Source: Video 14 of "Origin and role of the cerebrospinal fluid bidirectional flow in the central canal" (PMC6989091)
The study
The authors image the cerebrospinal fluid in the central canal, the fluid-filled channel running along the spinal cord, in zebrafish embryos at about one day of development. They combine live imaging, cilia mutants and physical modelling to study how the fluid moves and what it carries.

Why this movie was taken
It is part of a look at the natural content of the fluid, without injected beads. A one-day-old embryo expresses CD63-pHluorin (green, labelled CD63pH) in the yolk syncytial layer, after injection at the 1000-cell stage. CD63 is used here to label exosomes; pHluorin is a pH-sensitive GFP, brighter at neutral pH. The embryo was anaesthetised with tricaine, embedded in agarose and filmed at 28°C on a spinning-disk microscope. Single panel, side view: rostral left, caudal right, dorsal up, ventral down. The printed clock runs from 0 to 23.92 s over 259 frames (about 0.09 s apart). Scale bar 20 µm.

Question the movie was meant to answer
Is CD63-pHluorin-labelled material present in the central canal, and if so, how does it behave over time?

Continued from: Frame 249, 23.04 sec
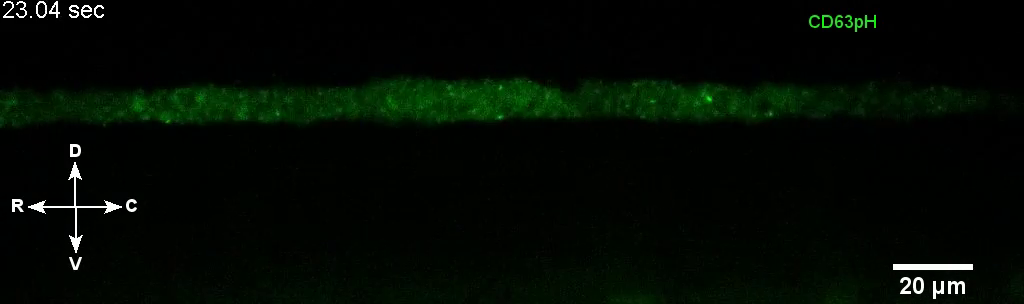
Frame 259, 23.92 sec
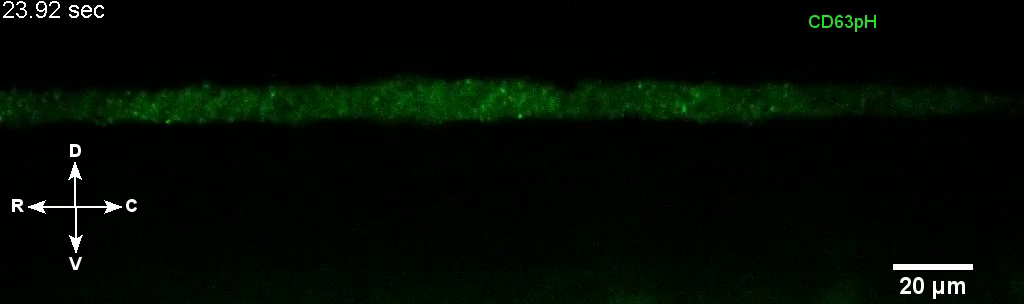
CD63-pHluorin particles in the canal end the movie with their strongest hint of transport in opposite directions. The bright punctum caudal to the notch reshapes with little net travel until 23.28 s, then moves about 6 µm rostrally by 23.92 s, sinking roughly 2 µm overall. A free 100 nm vesicle would typically diffuse 2–3 µm along the canal in that time, so flow probably contributes. Yet the rostral run continues to mid-depth or slightly below, where reported return flow should weaken. If this was the earlier restrained particle, any tether has given way.

On the ventral border rostral to the notch, a punctum shifts 1–2 µm caudally by 23.28 s, and a bright one lies about 3 µm further caudal at the end. The match is insecure, but its direction fits ventral flow. Averaged over the whole movie, the speckle agrees: it drifts rostrally by roughly 1 µm/s in the dorsal half and mid-lumen, and caudally by roughly 0.5–1 µm/s ventrally, only just above the scatter.

The elongated rostral ventral punctum still holds after almost 24 s. The canal therefore contains mobile CD63-pHluorin material, probably carried weakly by the cilia-driven flow while it diffuses, and material probably attached to its lining. Its route from the yolk syncytial layer is not seen.

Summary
Neuroepithelial cells enclose the central canal. In zebrafish, motile cilia are known to drive its fluid caudally along the ventral side, with rostral return dorsally (PMC6143598). CD63-pHluorin, expressed in the yolk syncytial layer, labels probable exosomes or vesicle clusters here. The canal holds them from 0 s to 23.92 s, while the surrounding spinal cord stays almost dark.

Most material appears mobile: fine speckle rearranges throughout, and puncta drift, reverse and pass through focus. Single tracks conflict, but the speckle averaged over the movie drifts rostrally by roughly 1 µm/s in the dorsal half and mid-lumen, and caudally by roughly 0.5–1 µm/s ventrally. The drift is weak, but has the same directions in both halves of the movie. The clearest single runs are rostral ones caudal to the dorsal notch, about 7 µm at 2.00–3.52 s and about 6 µm at 23.28–23.92 s.

Some particles are restrained. An elongated punctum on the rostral ventral lining stays within about 0.5 µm in every frame, so it is probably attached. A compact ventral punctum caudal to it lingers for over 5 s, then goes. A luminal punctum stays nearly in place from about 7 to 13.9 s, then fades; its later identity is uncertain.

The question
The movie clearly shows CD63-pHluorin material in the canal, in every frame. It also shows mixed behaviour: most of it moves within the fluid, and a little stays on the lining.

The average drift matches the known bidirectional flow. Measured the same way, the drift is also opposed in the study's wild-type bead movie (Video 1) and almost absent in one *elipsa* mutant (Video 4). The vesicles are therefore probably carried by the cilia-driven flow, but diffusion is strong enough that few single particles show it. The movie cannot show that every punctum is an exosome, since labelled membrane fragments or clusters could look alike. The signal is consistent with a yolk syncytial layer source, but arrival is not seen.

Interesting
1. *Ventral retention.* The long-held punctum could be a vesicle docked on floor-plate cells or cilia before uptake. I am confident of retention over 24 s, but not of docking or uptake. Label membranes and cilia, film for minutes, and add an acid-insensitive tag to detect entry into acidic endosomes.

2. *A restrained luminal particle.* The punctum caudal to the notch moved more across the canal than along it for about 7 s, and bright puncta kept returning near that place. Cilia or the Reissner fibre, which spans the canal by 24 h (PMC6089837), might snag vesicles; a slow local vortex could also keep one nearby. Confidence is low to moderate, because its identity is uncertain after 13.9 s. Image it with labelled cilia and SCO-spondin, and compare cilia and Reissner-fibre mutants.

3. *A persistent dorsal notch.* The labelled band is indented at the same site throughout, perhaps by a neuroepithelial cell bulging or rounding for division at the lumen. The indentation is clear, its cause a guess. Membrane and nuclear markers would identify the cell; beads would show whether it disturbs flow.

